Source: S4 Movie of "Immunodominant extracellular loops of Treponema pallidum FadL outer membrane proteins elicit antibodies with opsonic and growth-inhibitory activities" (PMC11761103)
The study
The authors test whether immune sera and antisera raised against surface-exposed loops of Treponema pallidum outer membrane proteins act directly on live spirochetes. Spirochetes are grown with Sf1Ep cottontail rabbit epithelial cells in TpCM-2 medium under low oxygen. All sera are heat-inactivated to remove complement activity.

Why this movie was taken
It shows T. pallidum, Nichols strain, after seven days of culture with 10% rabbit antiserum against TP0751, a periplasmic protein; this is one of the control sera, and companion movies show other sera. Single-panel darkfield microscopy, greyscale, no fluorescent marker: anything that scatters light looks bright on a dark background. Cultures were harvested as supernatant and trypsin-released fractions; which fraction is filmed is not stated. No clock or scale bar is visible; frame interval and pixel size are not given. About half of the 506 frames appear to be duplicates.

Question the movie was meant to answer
What do the spirochetes look like, and do they move, after seven days with this serum?

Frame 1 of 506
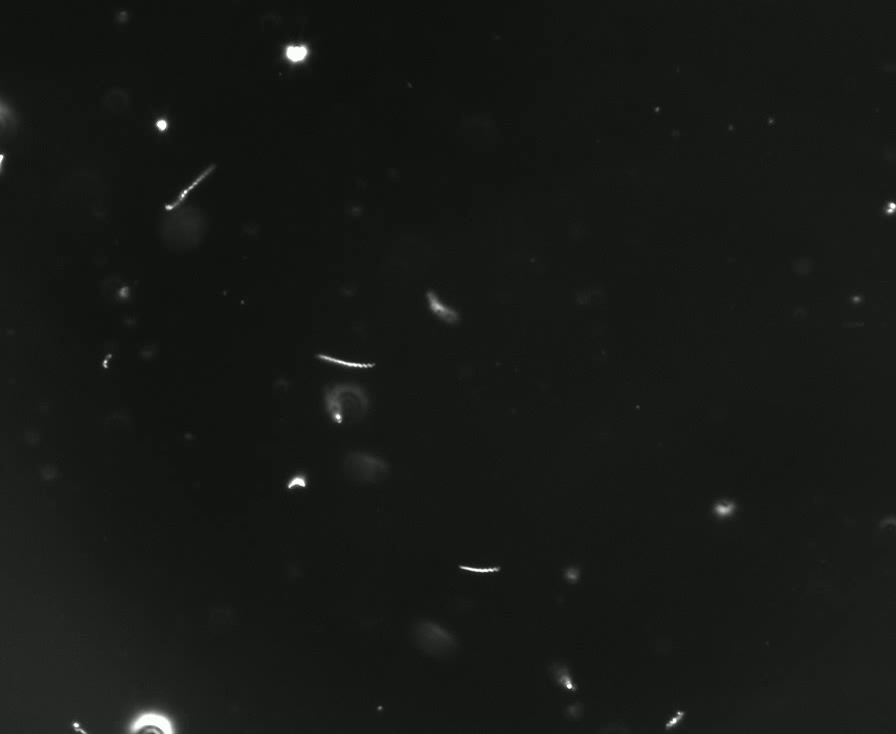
Treponema pallidum is a thin, helical spirochete that swims with flagella enclosed in its periplasm, between the outer membrane and the cell cylinder. From other work, motors near both poles turn these filaments, so the body rotates and undulates. Its outer membrane lacks lipopolysaccharide and carries few exposed proteins, which leaves antibodies few targets on an intact cell. TP0751 was once reported as a surface adhesin, but later evidence places it in the periplasm (PMC7521688), so its antibodies should be shut out unless the outer membrane is breached. Because complement is inactivated, this control asks whether seven days in serum from a rabbit immunized with a hidden protein is harmful in itself.

At least three treponemes lie in or near focus, as separate cells rather than a clump. The two gently curved ones still show the regular, closely spaced scattering of an intact helix, which argues against wholesale loss of the cell envelope. The third is mostly straight, with a bent, brightly scattering end and a bright spot along its body; that could be a tip bent out of the focal plane, attached material or a local envelope change. The compact bright bodies and hazy discs are probably host-cell debris and out-of-focus material, though some short pieces could be tilted spirochetes. One frame cannot show motility; active bending or rotation, distinct from passive drift, would be evidence that the flagellar motors are still powered.

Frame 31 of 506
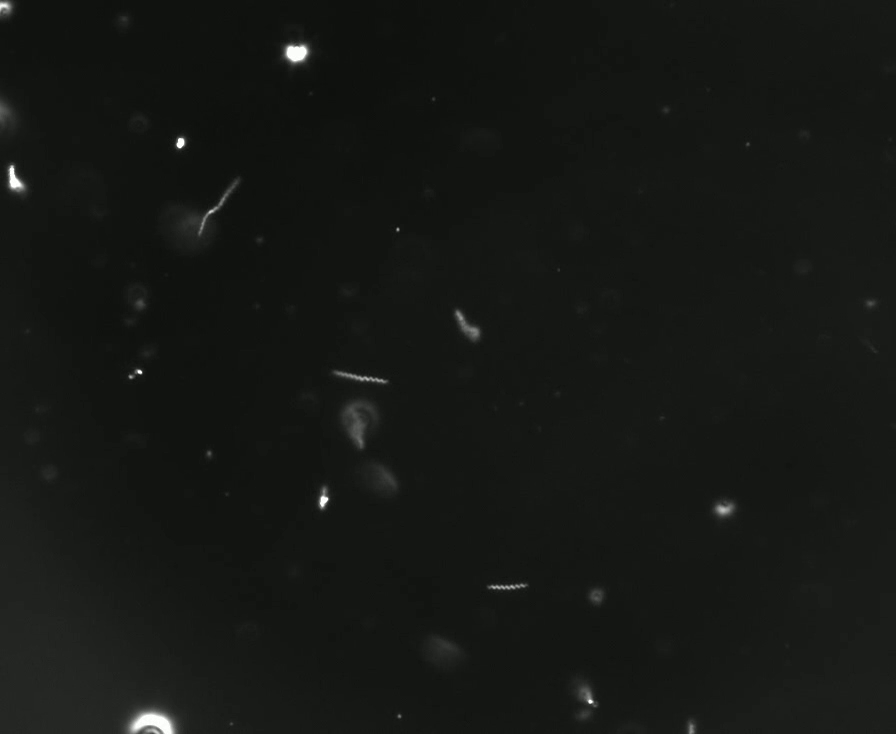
The treponemes are flexing actively, so their periplasmic flagellar motors are probably still powered after seven days in this serum. The middle cell, above the ringed haze, already beats: its body sags, passes through a nearly straight form, arches and sags again about every eight frames. The cell with the bent end kinks, straightens, arches, straightens and bends the other way, changes that a rigid body carried by flow could not make. The shorter cell lower in the field reverses a much weaker curve, and its helical turns come and go, as expected if it rotates or rolls. A blurred short body on the far side of the middle cell folds into a V, opens and bends again, so it is probably another treponeme.

None of them makes clear headway: they shift in the same direction as nearby free debris, while a few stuck particles stay put. That displacement is mostly fluid drift. In other work, spirochetes swim slowly in thin liquid and several species swim better in gel-like polymer media (PMC7225975), so poor translation here need not mean injury.

The bright end and spot noted earlier vanish within a few frames as the body moves, favouring a changing tilt or focus over a lasting envelope lesion.

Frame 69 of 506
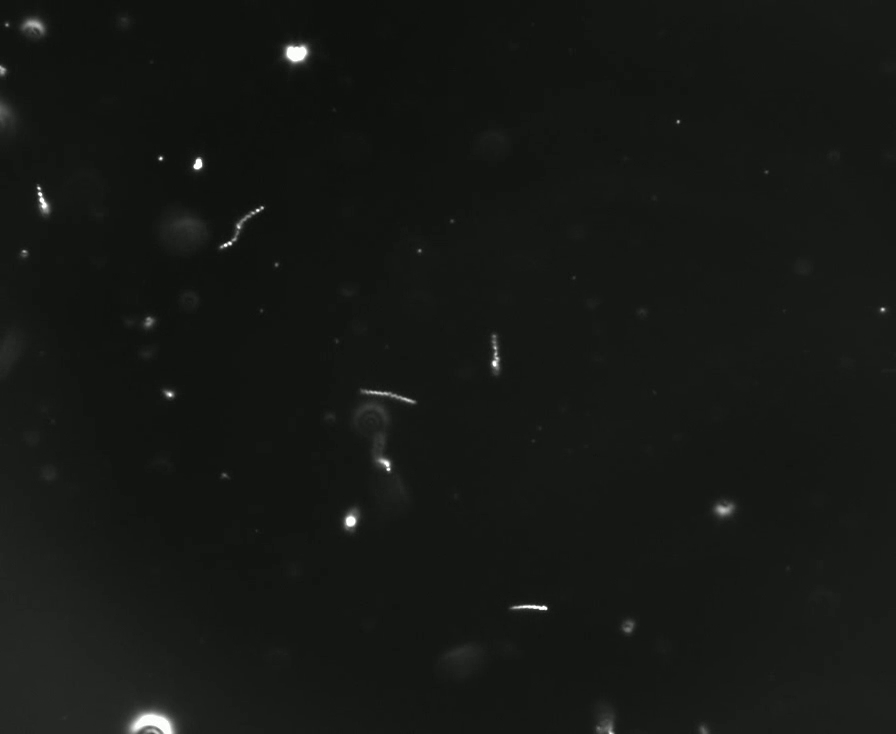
The treponemes keep bending and recovering, so flagellar torque is probably sustained rather than a brief twitch. The cell near the hazy disc straightens, folds sharply toward one end, partly unfolds, kinks nearer the middle, straightens again and ends in an S-shape. Because the bend changes place and direction and then relaxes, the cell cylinder seems to be flexing elastically under a changing load, probably from periplasmic flagella rotating against it. The middle cell bends less sharply but more regularly, alternating sag and arch about five times, one cycle every seven or eight frames. The shorter cell lower in the field curves only slightly.

Bright beads come and go along the bodies, probably as helical turns change their tilt and focus; they need not be blebs. The short, blurred body on the far side of the middle cell hooks one way, straightens, hooks the other way and resolves into a beaded helix, so it is a fourth, actively bending treponeme. Another body near the field's edge also resolves into beads and is probably one too.

The long cells still shift with free particles, so net swimming remains undetected. The bending cell also leaves the nearly stationary hazy disc, so it is not firmly attached there.

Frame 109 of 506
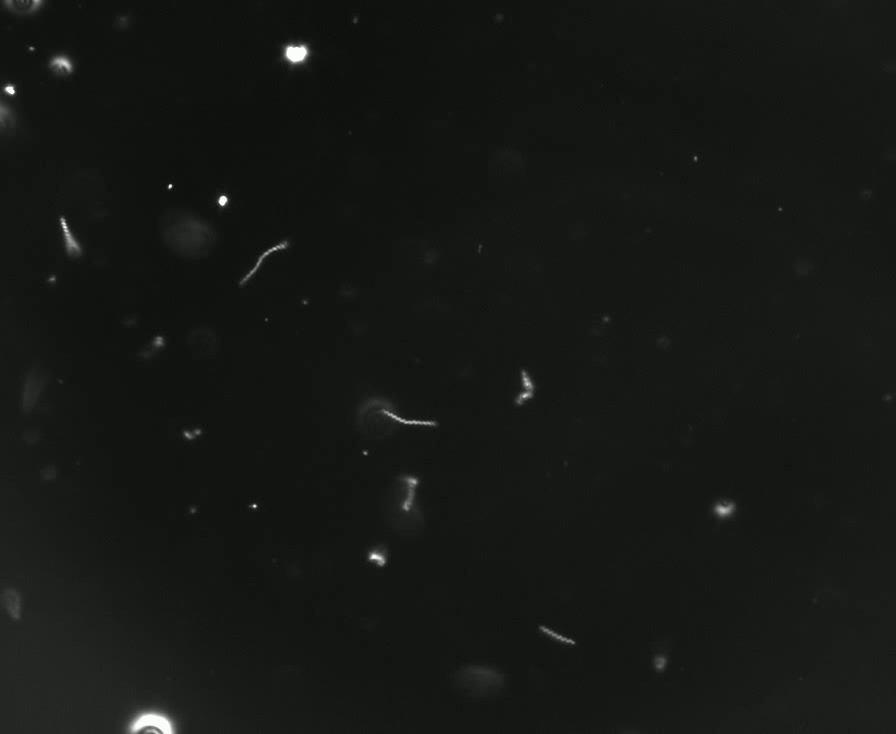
The treponemes keep generating bending force, and the middle cell beside the ringed haze keeps the steadiest beat. It alternates sag and arch roughly every eight frames, with the helical turns often sharp as it passes through straight. The bend could be truly reversing, or a curved body could be rolling about its long axis; either would fit flagellar rotation inside the periplasm. The previously S-shaped cell straightens, kinks, reverses its bend, arches, hooks at one end, curves the other way and returns to an S, so its bends remain reversible. The shorter cell lower in the field stays nearly straight and mainly changes orientation while its zigzag of turns fades and returns. The beaded far cell kinks, straightens and ends hooked.

Below the middle cell, a mostly blurred body comes into better focus as a beaded strand, probably another tilted treponeme.

The S-shaped cell still drifts with nearby debris. The middle cell lags somewhat, but slower fluid at its depth could explain that, so directed swimming remains unproven.

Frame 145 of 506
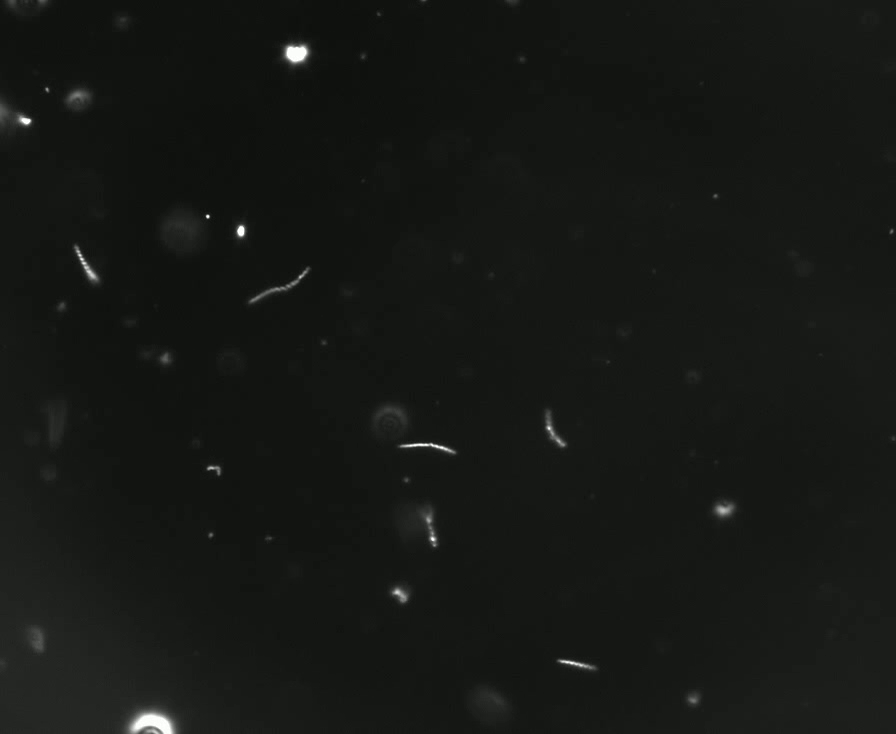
At least four treponemes continue to bend, so sustained flagellar activity is not limited to one unusually vigorous cell. The middle cell completes about five sag-arch cycles, one every seven or so frames, and passes through straight forms that are sharp along the whole length. That slightly favours true unbending over a curved body rolling edge-on, although a shallow curve could also stay in focus. The S-shaped cell straightens, bends near one end, then forms an S of roughly opposite sense, again without a fixed deformation.

The beaded far cell unhooks, bends the other way, straightens and bends again, with its helical turns visible. The strand below the middle cell also changes from kinked to nearly straight, but its blur leaves active bending less certain.

The middle cell separates from the ringed haze, so it is not tethered there. Cells and free particles still drift the same way at somewhat different speeds, probably because they lie at different depths; directed swimming remains undemonstrated.

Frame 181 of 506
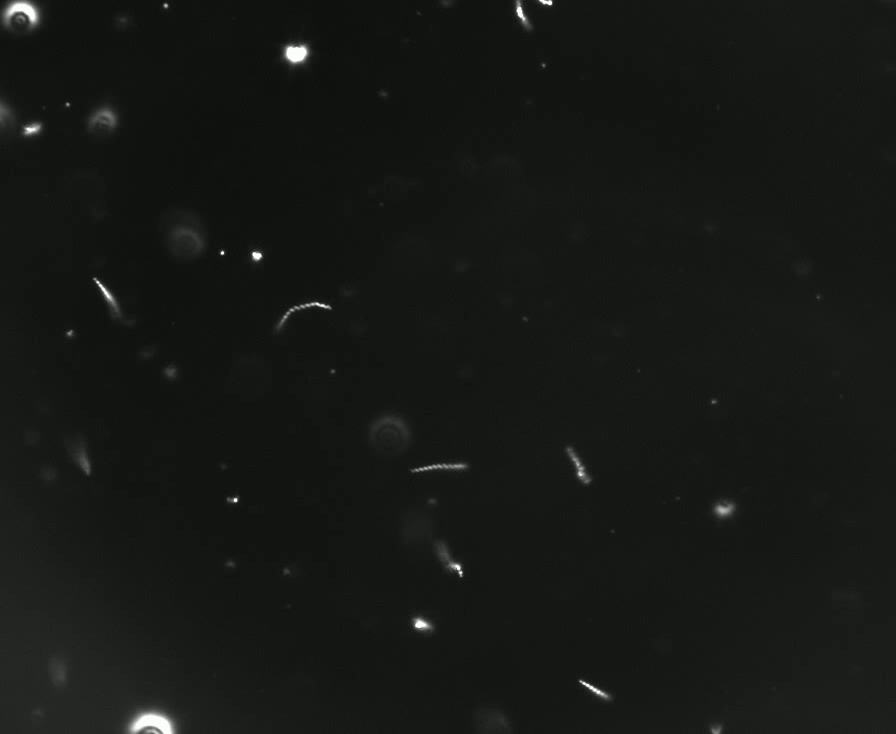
The treponemes keep flexing without clear headway, a pattern that may reflect poorly coordinated motors at the two poles. In *Borrelia*, cells flex without direction when the motors at both ends turn in the same sense, and swim when they turn oppositely (PMC5318424); that could apply here, although thin liquid alone would also limit thrust.

The S-shaped cell changes its mode: it bows one way as a whole and holds that sag for about ten frames, passes through a nearly straight form, then arches strongly the other way. These bends are larger and slower than its earlier ones. The middle cell alternates sag and arch about four times before returning to nearly straight, with regular helical turns sharp along its length. Its large-scale bends thus come and go over a preserved helix, which supports an intact, elastic cell cylinder. The beaded cell to its far side hooks sharply and recovers.

The strand below shortens to a blurred body with one bright end, probably by tilting through the focal plane. Another elongated, probable treponeme enters at the field's edge and kinks. Cells and free particles still share the drift, so directed swimming remains undemonstrated.

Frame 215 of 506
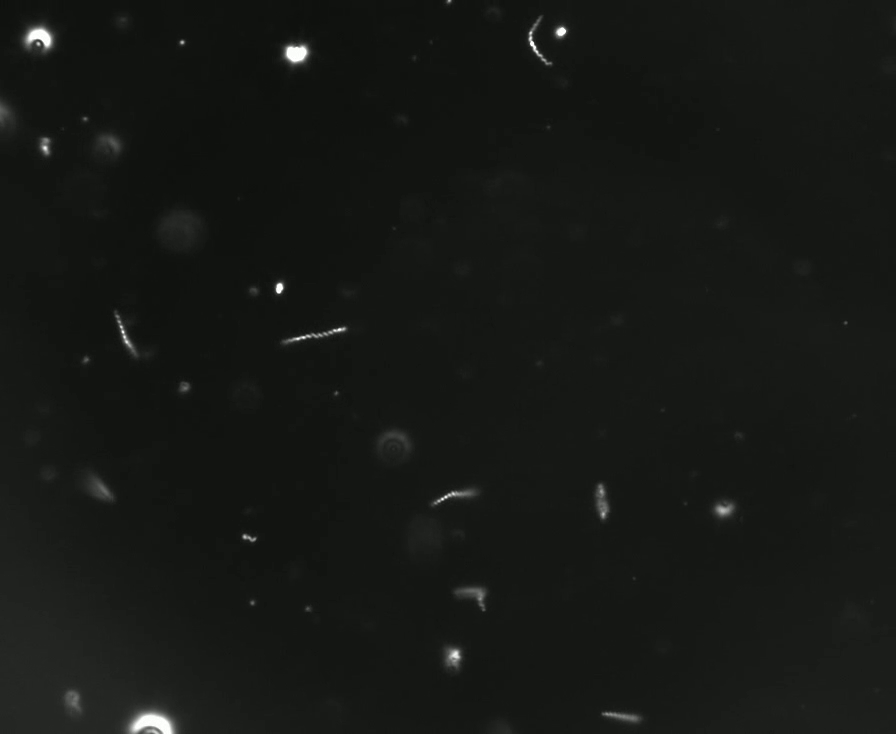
The treponemes keep driving bends back and forth, and the deeper strand now looks like an active cell too. The formerly S-shaped cell goes from an arch through an S to a sag, then arches again and straightens with its helical turns evenly spaced. The S between the two opposite curves suggests bending is redistributed along the body, as rotating periplasmic flagella could do, rather than one fixed curve simply rolling over. One full sag-to-sag cycle takes about 32 frames here. The middle cell reverses several times in the same interval, so a shared fluid pulse is an unlikely cause.

The strand below straightens, folds sharply near its blurred end, opens to a gentle curve, then folds near its opposite end to almost a right angle and holds that fold as the interval closes. The bend has moved along the body, so there is no single fixed hinge. Beading in its short arm supports a treponeme.

The newcomer at the field's edge resolves into a beaded, curved helix, confirming it as a spirochete. It and a bright particle move together, through attachment or shared drift. Directed swimming is still not evident.

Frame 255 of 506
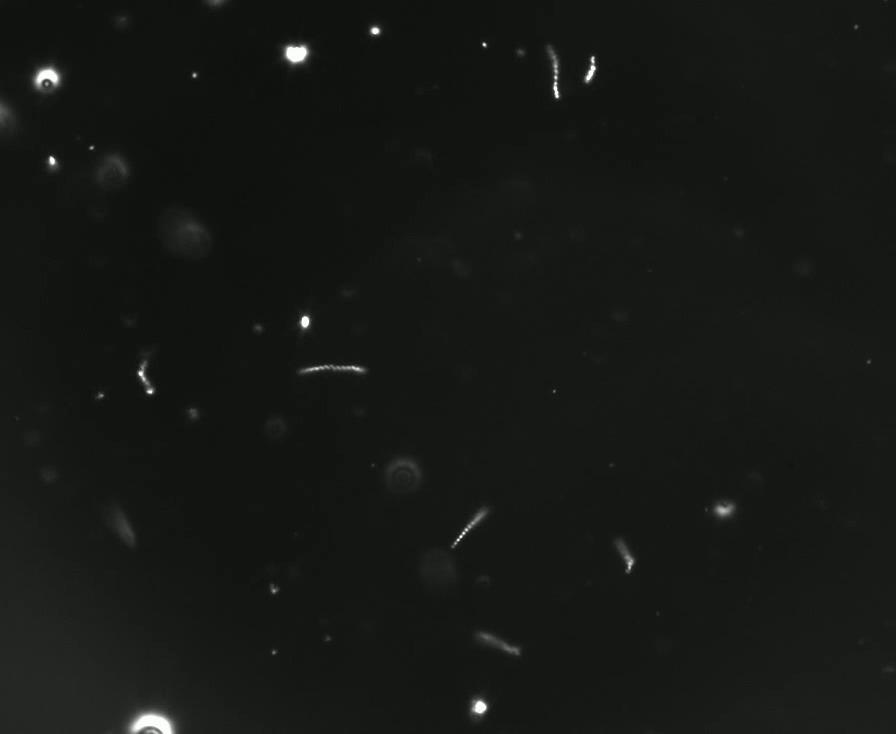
The deeper strand below the middle cell undoes its near right-angle fold after holding it for about 20 frames, so that bend was a sustained but reversible load rather than a permanently stiff kink. It passes through shallow kinks and a bent end, then lies almost straight, suggesting an elastic cell cylinder.

The formerly S-shaped cell speeds up: its sag-arch cycle shortens to about 14 frames, less than half its length in the previous interval, while the bends become shallower. It arches three times, sagging between, with its fine helix visible throughout. The middle cell beats faster still, reversing fully about every six frames, so each cell keeps its own rhythm. The beaded far cell hooks, recovers and hooks again, and a straight cell near the opposite side of the field bends into a V. Rotating periplasmic flagella remain the likeliest drive; steady rotation of a bent body could also give such regular repeats.

The curved newcomer straightens. Its bright companion lengthens into a short, beaded body, so it is probably a tilted spirochete, not a particle. A gap persists between them and both follow the common drift, so attachment is unsupported and directed swimming still not evident.

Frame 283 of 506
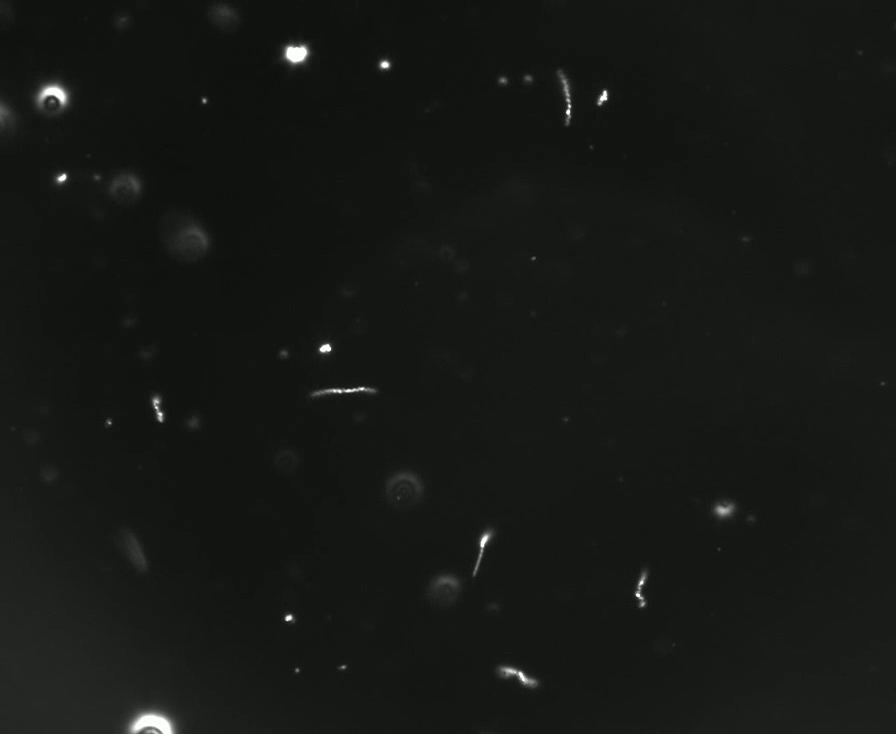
The treponemes keep reversing their bends. The formerly S-shaped cell holds its cycle of about 14 frames: it goes from a weak arch to a sag, nearly straight, a shallow arch, a sag with one end lifted, a clear arch and nearly straight again. This recurring reversal fits torque from periplasmic flagella that keep turning, although rolling of a curved body may contribute.

The deeper strand folds again near one end, then opens into a zigzag with two opposing bends. Load has therefore probably moved along the cylinder, with no single fixed hinge. The middle cell reverses its bend about every six frames for most of the interval while its body swings steeper, then calms to a shallow curve as one end blurs and brightens out of focus. The beaded far cell unfolds its V and later hooks one end, while the cell on the opposite side straightens, hooks and kinks near its middle.

The newcomer's beaded companion shortens to a compact bright body, probably by tilting, so compact bodies elsewhere could also be end-on treponemes. Cells still follow the common drift, with no clear swimming.

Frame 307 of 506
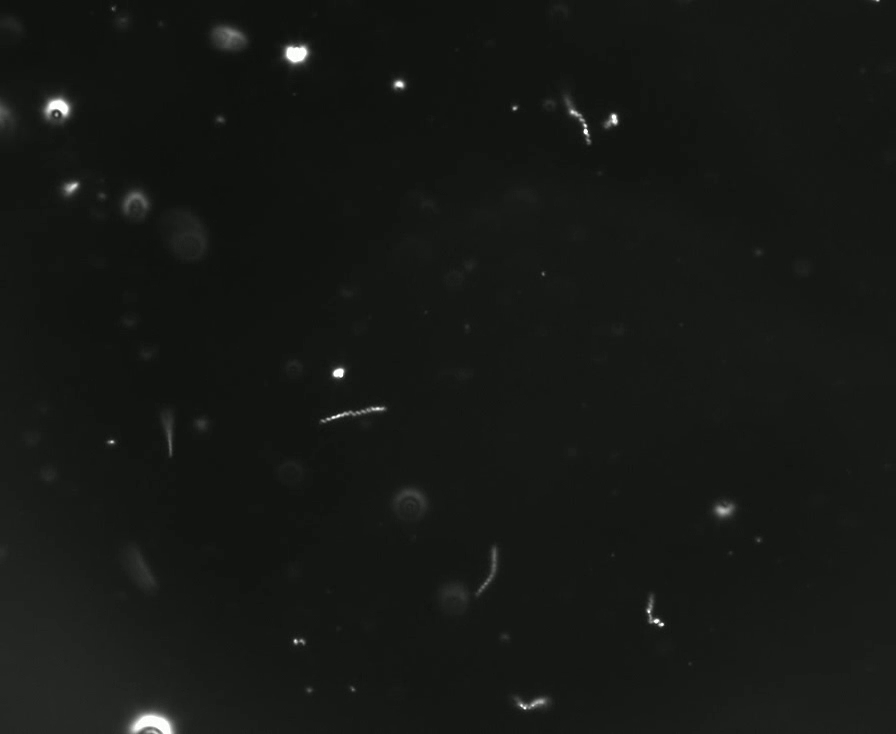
The treponemes are still flexing, and the formerly S-shaped cell keeps a regular beat of about 14 frames: it sags, straightens, arches, straightens, sags and ends with a brief, shallow arch. Its evenly spaced turns stay in focus along the body in the straight forms, so the helix appears intact. The repeat could reflect steady rotation of the periplasmic flagella, perhaps rolling a curved body as well as bending it.

The middle cell's bright end fades within a few frames and helical beading returns, again favouring tilt over a bleb. This cell bends only weakly for about ten frames, then resumes full reversals about every six, so its motors may have paused or its bend may have turned out of view. The far beaded cell opens its kink, straightens, then hooks one end into an L, while the deeper strand goes from its zigzag to nearly straight and then holds a V. The opposite-side cell opens from its kinked form into a straight body with one end out of focus.

The beating cell moves slightly farther than the free particle beside it, but particles also differ among themselves, so flexing still produces no demonstrable swimming.

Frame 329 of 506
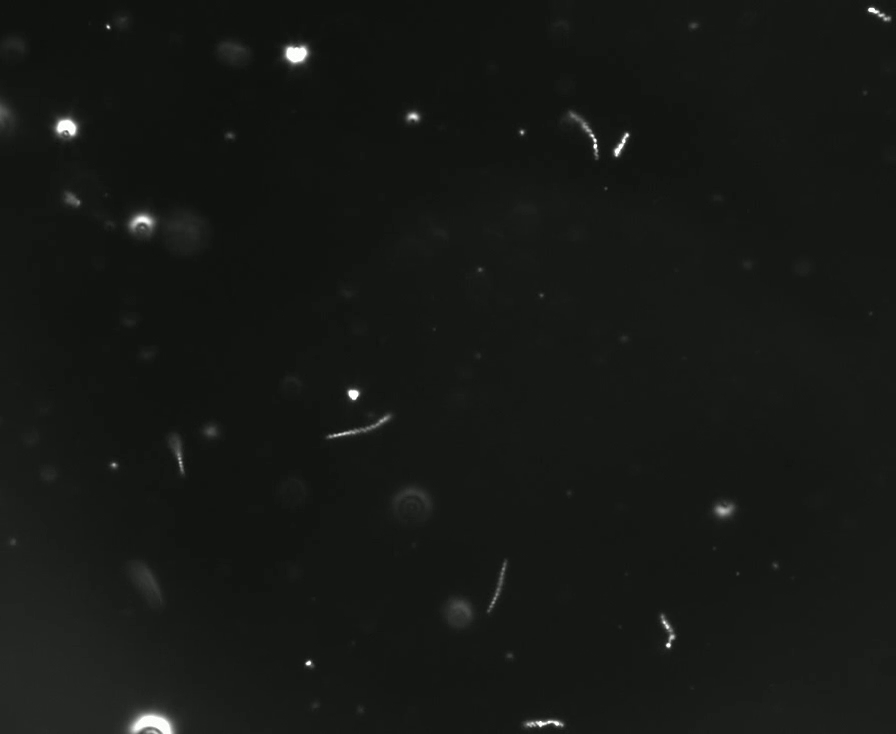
The treponemes are still throwing reversible bends, and the deeper strand now reverses its own. Its V flattens, passes through an arch into an opposite, peaked fold held for several frames, then lies nearly straight. Either flagellar load has switched sides of the cell cylinder or the bent body has rolled over; the final straightening again argues against a fixed kink. The formerly S-shaped cell keeps beating from straight to arch, sag, straight, arch and sag, its fine helix preserved. The far beaded cell hooks and relaxes repeatedly, while the middle cell reverses its bend about every six frames throughout, in focus along most of its length.

The newcomer's companion lengthens from a compact body into a beaded rod, strengthening its identity as a tilted spirochete. Another beaded, probable treponeme enters at the field's edge.

The beating cell now lags behind the particle beside it, the reverse of the last interval. The difference is as much sideways to the cell as along it, and drift rates vary among free particles too, so different depths are a likelier cause than thrust; swimming remains unproven.

